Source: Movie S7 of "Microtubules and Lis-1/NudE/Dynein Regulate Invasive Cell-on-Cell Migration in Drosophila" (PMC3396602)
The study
The authors image living, cultured Drosophila egg chambers. Border cells are a small cluster of cells that arise in the epithelium at the anterior end and migrate between large germ-line nurse cells toward the oocyte. The authors disturb microtubules or their regulators with drugs, mutants and RNAi and look at how the cluster behaves.

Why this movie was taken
It shows an untreated control egg chamber at early stage 9, around the stage when migration is initiated. Genotype slbo-Gal4, UAS-10xGFP/+: GFP marks the border cells; the polar cells inside the cluster show less bright GFP, and nuclei very little. The red membrane dye FM4-64 outlines cells. One confocal section through the middle of the cluster is shown. Top panel: GFP (green) with FM4-64 (red), overlap yellow; bottom panel: GFP alone in white. Anterior is left; the oocyte is off the image to the right. The printed clock runs from 0 to 110 min over 56 frames, about 2 min apart. No scale bar.

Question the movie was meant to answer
How do the cluster and the cells within it behave at this stage in a normal egg chamber?

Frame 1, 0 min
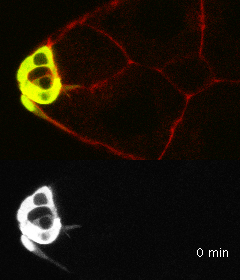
The border cell cluster is still lodged in the anterior epithelium, but it is already probing the germline. Brightly GFP-positive border cells surround a dimmer core, the polar cells, while darker round areas within bright cytoplasm are border cell nuclei. From other work, polar cells secrete the cytokine Unpaired, which activates JAK/STAT in neighbouring follicle cells and switches on slbo, turning them into motile border cells; here the slbo-Gal4 driver reports that fate. The cluster then delaminates and squeezes between nurse cells, gripping them through E-cadherin and steering toward oocyte ligands read by the receptors PVR and EGFR. This untreated chamber provides the baseline for microtubule disruption: how normal cells protrude, rearrange and detach.

At present the cluster's outer face lies flush with the egg chamber's anterior edge, so it has not detached. One border cell on the germline side sends a slender main protrusion, with a finer one beside it, into the seam where two nurse cells meet, the route toward the oocyte. The cell bodies have not followed. A separate GFP-positive cell lies against the cluster, its thin tail running along the chamber's edge; it is probably a flattening anterior follicle cell, though a late-joining border cell is possible.

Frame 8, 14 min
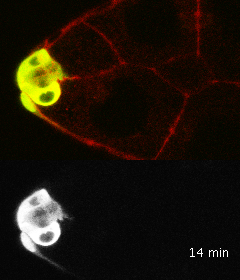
The cluster is still searching rather than leaving: its first protrusion is lost within minutes, and a new one begins in the same place. The slender extension between the nurse cells is dimmer and shorter by 4 min and gone from this section by 6 min, when only very short spikes fringe the germline face. The border cell that seemed to bear it then rounds up, while beside it a dimmer part of the cluster bulges toward the germline and, by 14 min, sends a short, ragged tip into the same nurse-cell seam. The lead has probably passed to a neighbouring cell. Rac-driven actin probably pushes such tips out, and without a firm E-cadherin grip on the nurse cells they collapse; in other work, border cells that fail to raise E-cadherin make shorter, briefer front extensions (PMC9519887).

The sharply outlined polar-cell core also blurs as intermediate GFP signal fills it, in one step between 6 and 8 min. Such a sudden change fits the cluster tilting or a focus change better than border cells creeping over the polar cells. The outer face stays at the anterior edge, so no detachment yet.

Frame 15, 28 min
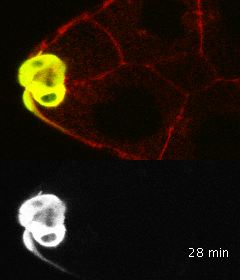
The cluster is still failing to hold a forward grip, but its attachment to the anterior epithelium may be starting to loosen. At 16 min a faint, longer process reaches into the nurse-cell seam; it is shorter by 18 min and nearly gone by 20 min. The adjoining border cell then ruffles at the germline face around 24-26 min, but that edge is smooth by 28 min. Repeated extension without traction suggests that protrusive activity is present while stable adhesion, or one dominant leader, is not.

On the side facing the epithelium, a border cell keeps a pointed corner until 26 min, then rounds up by 28 min, leaving a thin spike, perhaps a retraction fibre from a yielding contact. The germline face now lies farther from the chamber's anterior edge than at the start, by about an eighth of the cluster's front-to-back depth, but the cluster has not detached.

The dark core, with two profiles that are probably the polar cells, comes and goes: sharp at 22 and 26 min, blurred at 20 and 28 min. The neighbouring nurse-cell nucleus also widens in section over this interval, so the whole chamber is probably shifting through the focal plane. Both favour tilting or focus change over lasting coverage by border cells.

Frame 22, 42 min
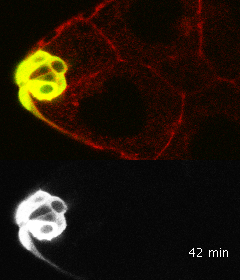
The cluster stays anchored and keeps reshuffling in place. A border cell at the germline face becomes distinct from 36 min, its round nucleus now beside the polar cells, completing a rosette around them. This cell has either moved into the section or the cluster has tilted; its nucleus blurs again at 40 min, so focus contributes. The core now resolves steadily as two dim profiles with a thin partition, supporting two polar cells enclosed by border cells.

Forward grip still fails. A tiny ragged tip enters the nurse-cell seam at 32 min and is gone by 36 min, then a blunt lobe bulges there at 38 min and flattens by 40 min. Actin-driven protrusion probably continues without adhesion strong enough to pull the cell bodies.

The epithelium-side corner is pointed again at 32 and 42 min, weakening my suggestion that this contact was yielding: it appears to be under fluctuating tension instead. Relative to nurse-cell junctions, the cluster has not advanced.

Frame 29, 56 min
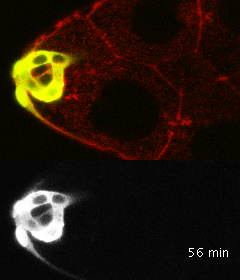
The cluster is now settling on one leading border cell, although it is still anchored. The cell at the germline face, whose nucleus became distinct earlier, bulges out ahead of its neighbours at 44-46 min with a cleft behind it and a faint haze in front. Around 48-50 min the cluster's surface frays in several places, and at 54 min this cell extends a tapering process toward the nurse cells that is still present at 56 min. The process is dim, so it probably lies partly outside this section. A neighbouring border cell throws out a sharp spike at 52 min, but this is a blunt corner at 54 min and gone by 56 min. That fits competition for the lead: in other work, a Moesin-dependent mechanism keeps Rac activity and protrusions to the leader (PMC6718686), though one spike cannot prove it.

The two polar cells stay enclosed, while a dimmer border cell with its own nucleus appears at the rear, either rotating in or revealed by focus. On the epithelial side a thin strand reappears at 54-56 min, consistent with a persisting tether. Relative to distant nurse-cell junctions, the cluster does not advance in this interval.

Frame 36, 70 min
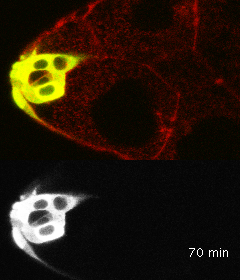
The cluster now has a persistent leader, and that cell's body is starting to follow its protrusion. The process extends by 58 min, stays dim and club-ended at 60 min, then at 66 min reaches the nurse-cell junction with a bright, ragged tip, almost as long as the cluster is deep. It looks shorter at 68 min but is not lost: by 70 min it is a broad-based taper pointing at that junction, with the leader's nucleus enlarged in section and nearer its base. Since 52 min that nucleus has moved about half its own diameter inward relative to distant nurse-cell junctions. Unlike the earlier collapsing tips, this one has probably gained E-cadherin grip, letting actomyosin draw cytoplasm and nucleus forward, although its dim phases could partly be movement out of the section.

A neighbouring border cell's small spike at 64–66 min is gone by 68 min, consistent with suppression of competing protrusions but not proof of it. At 68 min one of the two polar-cell profiles gives way to a rounded, nucleus-like profile beside the other, and both polar profiles are back at 70 min, which fits tilting or focus. The rear still holds at the epithelium, with thin strands persisting, so the cluster is stretching rather than detaching.

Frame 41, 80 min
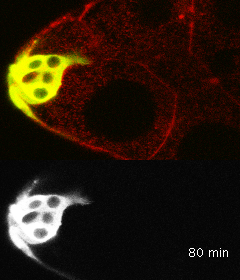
The same border cell still leads, but it is renewing its protrusion rather than hauling the cluster forward. The process shortens to a blunt wedge by 72-74 min, then re-extends toward the same nurse-cell junction from 76 min, and by 80 min it is a longer arm with a frayed, fan-like tip. Regrowth from one cell suggests that its bias outlasts each retraction, probably through guidance-receptor signalling to Rac, while its grip is still intermittent. The leader's nucleus, which had followed the arm by 70 min, now sits slightly farther back relative to the nurse-cell junctions, so that advance was not sustained.

A neighbour's front edge roughens at 72 min without producing a lasting rival. At 74 and 80 min, but not between, another rounded, nucleus-like profile replaces the polar-cell profile nearer the germline, leaving one dark polar profile as a slit. The reversals show that focus or tilting contributes, but the second polar cell grows fainter each time it returns, so the cluster may also be slowly turning. On the epithelial side, a thin strand recurs and the cluster's corner is drawn into a point at 78 min, consistent with a tether under tension. The cluster has not detached.

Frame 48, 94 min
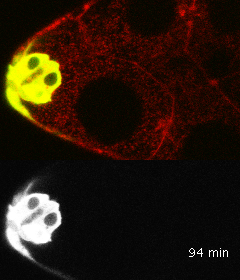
The cluster loses its lead protrusion and reshuffles, so the long-lived bias toward one border cell has not become migration. The leading arm thins to a narrow taper by 82-84 min, then is a thick, bright, blunt-ended arm at 88 min. It collapses quickly, to a stub at 90 min and a mere corner at 92 min, leaving a scalloped germline face by 94 min. The leader's nucleus slides back toward the polar cells by most of its own diameter between 82 and 90 min, so the cell body withdraws with the arm. Actomyosin contraction probably drew both back once E-cadherin grip failed, though some loss could be movement out of the section.

The leader's nucleus flickers in section, small at 84 and 88 min but full at 86 min, and is lost at 94 min. Another border cell's nucleus is prominent at the germline face from 82 min, apart from a dim moment at 84 min, and stays there. The second polar cell is reduced to a paler patch and then lost, leaving the core an oblique slit. Together these changes suggest that the cluster is rolling or its cells are moving over one another, beyond focus flicker; in other work border cells slide over the polar cells and move back and forth before detaching (PMC5382290, PMC9519887). A small spike at another front corner at 94 min may be renewed probing. The rear remains anchored, with no further advance.

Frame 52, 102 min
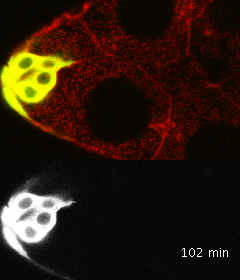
A border cell at the germline face rebuilds a forward protrusion within minutes, showing that losing the previous arm did not end the cluster's bias in this direction. Its small nucleus is back in section at 96 min beside the polar cells, its front edge spreads and frays by 98 min, and it then narrows into a ragged-tipped taper that lengthens by 102 min in line with the nurse-cell boundary. The nucleus moves forward to the taper's base as it grows. This is probably the former leader, since the nucleus returns, after a single frame out of view, to the place where the leader's had withdrawn, although a replacement cannot be excluded.

The other front corner, which carried a spike at 94 min, blunts and is smooth by 100 min. As the new arm extends, its rival withdraws, again fitting restriction of protrusion to one leader.

Four border cell nuclei now ring the narrow polar-cell core. The arm pulls nothing forward yet: the cluster body sits slightly farther back from the nurse-cell junctions, along with the chamber's anterior edge, so it remains anchored.

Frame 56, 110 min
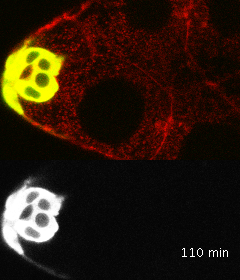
The border cells end the recording still probing and anchored, because this latest arm also collapses. The lead cell's ragged taper shortens to a wedge by 104 min and is gone by 106 min, leaving a haze that may be protrusion outside the section. The cell then rounds into a smooth lobe at 108 min, and its nucleus, large in section, lies farther forward than under the taper, so the cell body has partly filled the place of the arm. The gain does not hold: by 110 min the lobe has pulled back, its nucleus has slid back by most of a nuclear diameter, and only a short frayed corner remains, while the neighbouring border cell bulges forward across a new cleft. Cortical contraction after lost E-cadherin grip probably drew the lobe in. The neighbour's bulge fits released suppression once the leader fails, though shape change alone would look similar.

The polar-cell core changes from slit to wedge as nuclei shift around it, so the cluster keeps rolling or tilting. Strands still link it to the anterior epithelium. Over 110 minutes, these normal cells protrude repeatedly and reshuffle without detaching, so initiation here looks like a prolonged search, probably limited by reach, traction and release more than by protrusive activity.

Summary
Border cells leave the anterior epithelium by gripping nurse cells, pulling forward and releasing their rear contacts. Here they protrude persistently without completing this cycle. Polar cells, the dimmer core, stay enclosed by the GFP-bright border cells. A slender process lies between nurse cells at 0 min and is lost by 6 min, and short tips come and go until about 42 min. From 54 min one border cell dominates: its process is longest at 66 min, tapers at 70 min, regrows by 80 min and collapses at 90–92 min. Another arm, probably from the same cell, forms at 98–102 min and is gone by 106 min. The leader's nucleus moves forward as arms hold and back when they fail. Grip on the nurse cells is probably unstable.

The cluster does shift inward. By 70–110 min its front lies farther from the chamber's anterior edge than at 0 min, by at least a third of its starting front-to-back depth; relative to distant nurse-cell junctions the final gain is only about a fifth. GFP-positive cells or strands fill the space behind, so this is a small inward shift or reshaping, without detachment.

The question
In this normal chamber, the cluster stays at the anterior end for 110 min while its border cells repeatedly extend and retract protrusions toward the germline. The movie answers clearly for protrusion and failure to detach: compare 0, 66, 94 and 110 min. In the paper's other control (Movie S5), the front arm becomes about as long as the cluster is wide and persists while the cluster detaches; here it never much exceeds half that width. In other work, detachment depends on how far the extension reaches (PMC9519887), so short reach may explain the delay here.

It answers partly for movements inside the cluster. The core changes from two profiles (0, 70 min) to a slit (94 min) and a wedge (110 min), while another border cell's nucleus takes up a lasting place at the germline face from 82 min. This suggests rolling or rearrangement, as in other work where border cells move back and forth before detaching (PMC9519887) and slide over polar cells (PMC5382290). But core profiles also flicker within single frames, and a nearby nurse-cell nucleus roughly doubles in section, so the chamber shifts through the plane too. Neither adhesion, force nor microtubules are shown, and one chamber cannot establish how typical this delay is.

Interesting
1. GFP-positive cells accumulate behind the cluster. A tailed cell is present throughout, and by 94–110 min a bright layer and strands cover the anterior side. They may be late-joining border cells, neighbouring follicle cells activating slbo, or trailing tethers. The control in Movie S2 shows GFP in flattened anterior follicle cells and in a strand left behind after detachment. Total GFP rises by about two thirds, so some cells may only be accumulating reporter. The pattern is fairly certain, the identity is not. Photoconvertible lineage marking with z-stacks and fate markers would test this.

2. Protrusions repeatedly point toward one nurse-cell junction (0, 66, 80, 102 min), even after collapse. Early ones follow the seam between two nurse cells; from 54 min the arm starts at a different corner, and the seam beneath it is not always resolved. The seam may offer an easier path or an adhesive one, or guidance signals may happen to point there. I am moderately sure of the direction, less sure that it is one seam. Reducing nurse-cell E-cadherin or guidance ligands, while imaging in 3D, would separate these.

3. The nearest nurse-cell junction shifts toward the cluster by about half the cluster's depth beyond the drift of distant junctions, and FM4-64 signal in nurse-cell cytoplasm about doubles. Nurse cells may be reshaping and internalising dye, so the substrate may not be static. Confidence is low, because movement through the focal plane and culture stress could contribute. Genetically encoded membrane markers without dye would test it.

